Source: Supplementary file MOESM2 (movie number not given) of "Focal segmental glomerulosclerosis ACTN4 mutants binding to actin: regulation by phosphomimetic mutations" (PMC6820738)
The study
The authors express eGFP-tagged wild-type or mutant ACTN4 in cultured melanoma cells, fibroblasts and podocytes. The mutants include kidney-disease (FSGS) mutations such as K255E, an artificial Y265E mutation, and versions with added Y4/31E changes that mimic phosphorylation. They test actin binding, location in the cell and cell motility.

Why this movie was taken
It appears to belong to the live tracking of transiently transfected cells, filmed about 16 h after transfection at 37 °C. It is a single greyscale fluorescence panel; the signal is probably the eGFP tag on ACTN4. The file has no label, so the construct (wild type or a mutant) and cell type (probably WM1158 human melanoma) are not certain. The methods give one image every 10 min for 6 h, which fits the 37 frames. No clock or scale bar is visible.

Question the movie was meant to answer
How is the tagged protein distributed in the cell over time, and do the cell's shape and position change?

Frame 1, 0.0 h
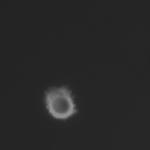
A single cultured cell, probably a melanoma cell, is expressing what is most likely eGFP-tagged alpha-actinin-4. ACTN4 forms antiparallel dimers with an actin-binding domain at each end, so it can tie neighbouring filaments into bundles and networks. In other work it concentrates in lamellipodia, along stress fibres and near adhesions, where its brief, reversible binding lets the cytoskeleton bear force yet still remodel as the cell crawls. K255E binds actin more tightly, whereas phosphomimetic Y4/31E changes are reported to weaken binding. The movie can therefore test whether the tagged protein sits on actin structures or stays dispersed, and whether the cell can still change shape and move.

At the start the cell is compact and only modestly spread. ACTN4 fills the cytoplasm and is largely excluded from a darker oval, almost certainly the nucleus; the residual signal there may be cytoplasm above and below it. The brightest band hugs the nucleus, probably because the cell is thickest there, and no stress fibres are resolved. The nucleus lies off-centre, with a broader, fainter, ragged apron of cytoplasm on one side and short projections along the flanks. This hints at front–rear polarity, with the apron as a possible front, but one frame cannot show migration.

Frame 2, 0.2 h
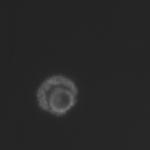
The cell has spread asymmetrically, turning its ragged apron into a broad, rounded lamella around much of the nucleus. The edge advanced farthest on the apron side, supporting the earlier guess that this is the front. The opposite edge and the nucleus shifted slightly the same way, a first hint of translocation. Actin polymerising against the membrane probably drives this extension, with new adhesions holding it down, though neither is visible here.

ACTN4 now forms a wide, mottled outer band, separated from the perinuclear rim by a darker crescent. It may be binding the dense actin network of the lamella, leaving the zone behind with less actin or less cytoplasm. A thickened, ruffling margin could give the same pattern without selective binding. The whole cell is dimmer because it flattened: its footprint grew by more than half, while its total ACTN4 signal above background stayed within about 5%. The same pool of protein is spread more thinly, with no sign of loss or bleaching. Stress fibres remain unresolved.

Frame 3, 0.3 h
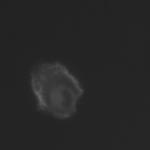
The cell is still spreading and flattening, and has changed from a rounded disc to an angular, elongated shape. Its lamella advanced farthest on the apron side, but the flanks also moved out and the opposite edge crept slightly outward instead of following. The earlier hint of translocation is therefore not supported: so far this is mostly polarised spreading.

ACTN4's broad outer band has given way to narrow strips along the two flanks, one fairly straight and ending at a pointed corner, the other forked. Actin bundles crosslinked by ACTN4 and tensioned by myosin between adhesions could produce such edges, with the corner a likely anchor point. Folded or ruffling membrane could look similar. The leading margin is fainter and more diffuse, so ACTN4 is not strongly enriched there, perhaps because that sheet is very thin. The perinuclear rim has faded and the nuclear outline is harder to follow, consistent with further thinning, although focus may contribute.

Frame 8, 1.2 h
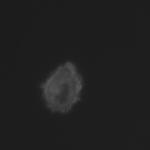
The cell has withdrawn its broad lamella and now cycles through short-lived protrusions without settling on a front. Most of the apron was lost within about ten minutes. Its flank corner outlasted it briefly, then also disappeared, while lobes and spikes came and went elsewhere on the margin. By 1.2 h the cell is a smaller teardrop with one blunt lobe and a finely ragged edge, and its nucleus has barely moved. The earlier reading of the apron as a lasting front now looks wrong. Actin-driven extension probably keeps outrunning adhesion, so myosin tension and membrane tension pull the sheets back.

ACTN4's flank strips were equally brief. It now forms a patchy, narrow rim around a fairly even cytoplasm, and the brightest rim segments shifted between sides. This fits a crosslinker that rebinds wherever cortical actin is reorganising, or folded membrane at retracting edges; it argues against stable stress fibres. The interior stands out more, consistent with thickening as the cell contracts.

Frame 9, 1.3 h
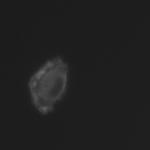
The cell has now made its first clear whole-cell step. One long flank pushed outward, on the side that bore a small spike at 1.2 h, while the opposite flank withdrew by a similar distance, roughly a third of the cell's width. The nucleus followed only about half as far and now lies close against the retreating edge. This unequal movement argues against simple stage drift. Actin assembly at the new front, coupled to myosin-driven retraction and adhesion release at the rear, probably produced the step, but one interval does not show that the polarity will last.

ACTN4 has become polarised too. It gathers in bright patches along the advancing flank and at one pointed end, whereas the rear keeps a thin, smooth rim. The patches could be crosslinked actin in ruffles or near new adhesions, or simply thicker folded membrane. The rear rim fits a taut cortex, although cytoplasm squeezed beside the nucleus could look similar.

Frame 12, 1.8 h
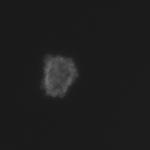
The cell has reversed its polarity, spread again, then contracted sharply, so the step at 1.3 h did not start persistent migration. By 1.5 h the former rear had pushed out two lobes flanking a notch beside the nucleus, while the former front lost its bright patches and withdrew slightly. Within the last ten minutes the cell lost roughly a third of its area, mostly by pulling in the former front and one pointed end. The newly advanced side held its position, so the cell body shifted that way. Stronger adhesion there, with myosin-driven release elsewhere, could explain this.

ACTN4 followed the edges: it lined the new lobes at 1.5 h, dimmed there by 1.7 h, and now forms a thick, ragged, grainy rim around a mottled interior. The cell is brighter because about the same total ACTN4 is packed into a smaller footprint, so its cytoplasm must have thickened. Thick cytoplasm and folded cortex over the nucleus probably hide it, although a focus change could add to the blur. Early mitotic rounding is possible but unsupported.

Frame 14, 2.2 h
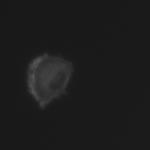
The cell has respread after its contraction and repolarised, with a broad front on the flank farthest from the nucleus. That flank advanced over both ten-minute steps, first at one corner and then along most of its length, by about two-fifths of the cell's 1.8 h width in all. The opposite edge drew in less, so spreading exceeds translocation. As the cell flattened and dimmed, its nucleus reappeared near the trailing edge, and by 2.2 h it had shifted slightly frontward. Flattening makes the mitotic rounding raised at 1.8 h unlikely.

ACTN4 went from an all-round grainy rim to faint parallel streaks behind the advancing flank at 2.0 h, then to a crescent along the front with a sharp inner boundary. Actin flowing rearward and compacted by myosin into crosslinked arcs could produce this, although ruffles or folds could look similar. One end of the crescent tapers to a bright point, possibly an adhesion-anchored corner, while the rear keeps only a thin rim.

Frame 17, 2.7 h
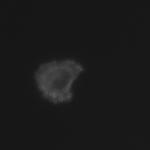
The cell is switching its protrusions from side to side, and the front it had built by 2.2 h did not last. Within ten minutes that flank drew in and lost its ACTN4 crescent, while the former rear pushed out two lobes around a notch beside the nucleus, much as at 1.5 h. By 2.5 h the old front had extended again, stretching the cell between opposing protrusions, then it withdrew once more. The nucleus moved little throughout, so this is mostly competition between edges, perhaps because none holds adhesion or actin assembly long enough to win.

ACTN4 tracks these shifts, with patches moving from one rear lobe to the old front and then to a broad, ragged lobe beside the nucleus, where short radial streaks could be small actin bundles or ruffles. A narrow ACTN4 strip was already clear by 2.5 h along the flank beside the nucleus, while the cell was stretched. It outlasted the second withdrawal and now lines the concave edge between the ragged lobe and a pointed corner. Concave edges in other cells often carry a contractile actin bundle strung between adhesions, a plausible reading here, although squeezed cytoplasm beside the nucleus could contribute.

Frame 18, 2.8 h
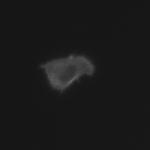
The cell has taken another whole-cell step, this time toward the pointed corner, which widened into a smooth, rounded lobe. The ragged lobe beside the nucleus collapsed and the edge opposite the new front drew in, while the nucleus followed the front by about a fifth of the cell's length. The concave flank stayed nearly in place, so uniform stage drift does not explain the move. Short, thin tails at two trailing corners look like retraction fibres, suggesting that contraction pulled the edges in while a few attachments still held.

ACTN4 lost the lobe's grainy patches and radial streaks, which were evidently transient. Its strip along the concave flank instead persisted, becoming straighter, thinner and sharper from the trailing tip toward the new lobe. This strengthens the reading of a tensioned, crosslinked actin bundle over squeezed cytoplasm, although a folded edge remains possible. The new lobe has only a modest ACTN4 rim, so protrusion here does not require strong enrichment.

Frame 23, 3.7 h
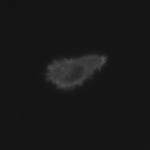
The cell has kept the front it formed at 2.8 h, the longest it has held one direction so far. It first stretched both ways, with the front narrowing to a point and the rear spreading into a broad sheet, while the nucleus slipped slightly back at 3.0 h. From 3.3 h the rear drew in while the front widened, then tapered by 3.7 h. Most of the nucleus's progress came as the rear drew in. Overall the front gained about a quarter of the cell's length, but the nucleus only about a tenth, so elongation outpaced translocation. Repeated actin-driven extension, followed by myosin-driven retraction of the rear, could explain this stepwise progress.

ACTN4's strip on the concave flank lasted until about 3.2 h, then gave way to a curved rim as the flank bulged beside the nucleus and its notch filled in. The bundle, if it was one, probably lost tension or an anchor. ACTN4 patches lined the wide front at 3.5 h and now mark its narrowed tip, perhaps at ruffles or adhesions. Short spikes fringe the rear and nearby flanks, and could be retraction fibres or filopodia.

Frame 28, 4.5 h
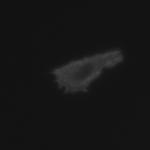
The cell has continued its advance in the same direction through another stretch-and-retract cycle, keeping one polarity longer than before. Until 4.2 h it spread into a thin triangle: the front tapered to a point, the rear reached backward and a new side lobe grew. The nucleus slipped slightly back until 4.0 h, then began to recover while the rear was still extended. Its largest forward step came by 4.3 h, as the side lobe collapsed and the front surged ahead. The rear's strongest withdrawal came only afterwards, by 4.5 h, as the front widened into a paddle. Opposing protrusions probably built tension until the weaker attachments released. The front gained about a quarter of the cell's length, the nucleus roughly an eighth, so elongation still outpaces translocation.

ACTN4 marked the front tip and, at times, the side corner, with a strip along the concave flank between them at 4.0–4.2 h, much like the earlier strip at 2.8 h. Recurrence between pointed corners supports a tensioned actin bundle, although no adhesion marker confirms it. The strip became a ruffled band as the lobe collapsed. Spikes at the withdrawn rear are probably retraction fibres.

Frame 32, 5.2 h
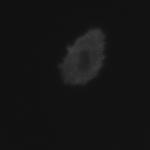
The cell has turned by splitting its front and keeping one branch, ending the long advance in one direction. The paddle broadened by 4.7 h and divided into two lobes by 4.8 h. The lobe in line with the old path then collapsed completely within ten minutes, while the sideways lobe survived and kept a small spike at its corner at 5.0 h. By 5.2 h the cell is a shorter, broader teardrop whose long axis has swung roughly 35° toward that lobe. The nucleus shifted toward the new side mostly by 4.7 h, before the lobes separated, and later reoriented with the cell. Two actin-driven fronts probably competed until the old one's adhesions released.

ACTN4 formed a narrow strip along the concave flank at 4.7 h and patches at the widening front. At 4.8 h its largest patch lay on the lobe that soon collapsed, with a smaller one in the cleft, so enrichment did not mark the winning front. At 5.0 h it lined the flank facing the lost lobe, most strongly toward the rear. These sites fit crosslinked actin in ruffles or contracting cortex, although folds remain possible. By 5.2 h ACTN4 is nearly even outside a clear nucleus, consistent with a flatter cell that has few lasting bundles and no strongly enriched edge.

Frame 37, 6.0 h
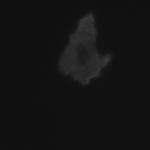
The cell has kept the branch it chose at 5.2 h and run another stretch-and-retract cycle along it. The front widened into a squared edge by 5.3 h, then narrowed and advanced by about a quarter of the cell's length, mostly before 5.7 h, while a trailing corner reached backward. The nucleus edged forward at 5.3 h but made little headway while that corner extended. It took its largest forward step by 5.8 h, in the same ten minutes as the corner withdrew, for a net gain of about a tenth of the cell's length. Rear release may have freed the cell body, but the order within that interval is not resolved. By 6.0 h the front has stalled, the rear is ragged and partly re-extended, and a side lobe has grown beside the nucleus as a possible rival front.

ACTN4 lined the squared front, then the trailing corner at 5.5 h, and now the side lobe's tip, fitting brief enrichment in crosslinked actin or ruffles. The new concave flank lacks a clear strip, so concavity alone does not predict an ACTN4 bundle. Most ACTN4 stays dispersed, yet the cell remains motile; this alone cannot identify the construct.

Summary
ACTN4 crosslinks actin, and its reversible binding is known to let the cytoskeleton bear force yet remodel. Here one cell, probably melanoma, spread from a compact form and then crawled by rebuilding its edges. Until about 2.7 h, protrusions competed: a broad lamella formed by 0.3 h and was lost by 1.2 h, a step at 1.3 h reversed by 1.5 h, and a front with an ACTN4 crescent at 2.2 h withdrew within ten minutes. Even so, the nucleus crept about two-thirds of a starting cell length toward the side of the first lamella. From 2.8 to 4.5 h the cell kept one direction through stretch-and-retract cycles. It then split its front, kept one branch by 5.2 h and advanced along it, ending elongated with a side lobe at 6.0 h. Actin assembly, adhesion and myosin contraction probably drove these cycles, though none was labelled. ACTN4 stayed mostly cytoplasmic and low over the nucleus, with brief enrichment at changing edges. Total ACTN4 signal above background stayed within about 5% of its starting value, while mean brightness rose and fell inversely with cell area. Spreading and thinning therefore account for the dimming, with little net protein loss or bleaching; the falling background adds to the darker look.

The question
The movie answers partly. ACTN4 is mainly dispersed in the cytoplasm (0.0, 3.7, 6.0 h), with temporary enrichment in rims, a front crescent (2.2 h), flank strips (2.5–3.2, 4.0–4.2, 4.7 h) and protrusion tips (3.7, 6.0 h). Lasting stress fibres are never resolved. In podocytes from other work, wild-type ACTN4 was mainly cortical and at adhesions, whereas the mouse mutant K256E, equivalent to K255E, lay almost exclusively along stress fibres [PMC4545552]; this cell looks less like the latter, but that does not identify its construct. Shape clearly changes, from round to angular, teardrop, triangular and elongated. Position changes too: between 0.0 and 6.0 h the nucleus moved about one and a half starting cell lengths. Unequal edge movements show real migration, but without a fixed landmark some drift could contribute to the total. With no actin or thickness marker, and no construct labels here or on the study's companion movies, the movie cannot show actin binding or a mutant's effect.

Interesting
1. ACTN4 strips recurred along the flank beside the nucleus when the cell was stretched between protrusions (2.5–3.2, 4.0–4.2, 4.7 h), but not along the concave flank at 6.0 h. An unlabelled companion movie shows a cell holding such a strip along a straight to gently convex flank for over an hour. Strips may mark bundles under tension rather than curvature itself. Confidence is moderate, because folds could look similar. Image F-actin, myosin and paxillin together, then cut a strip by laser and measure recoil.

2. From 2.7 h, forward steps of the nucleus coincided with rear withdrawal (correlation about 0.7 over 20 ten-minute steps), as at 5.8 h. The order is not resolved, and by 4.2 h the nucleus had begun to advance before the rear withdrew. Rear release may help translocation without being strictly required. Confidence is moderate for the coupling, low for the cause. Track the nucleus and rear adhesions at shorter intervals, and locally activate or inhibit RhoA at the rear.

3. Fronts lasted longer after 2.8 h, when a new lobe advanced with only a modest ACTN4 rim. By contrast, the ACTN4-rich crescent at 2.2 h and the ACTN4-rich lobe at 4.8 h both collapsed within ten minutes. Persistence may depend on adhesion or cell elongation more than on strong ACTN4 enrichment. Confidence is low from one cell. Track many cells of each construct with a volume marker, and compare edge ACTN4 with protrusion lifetime, including on micropatterned lines.

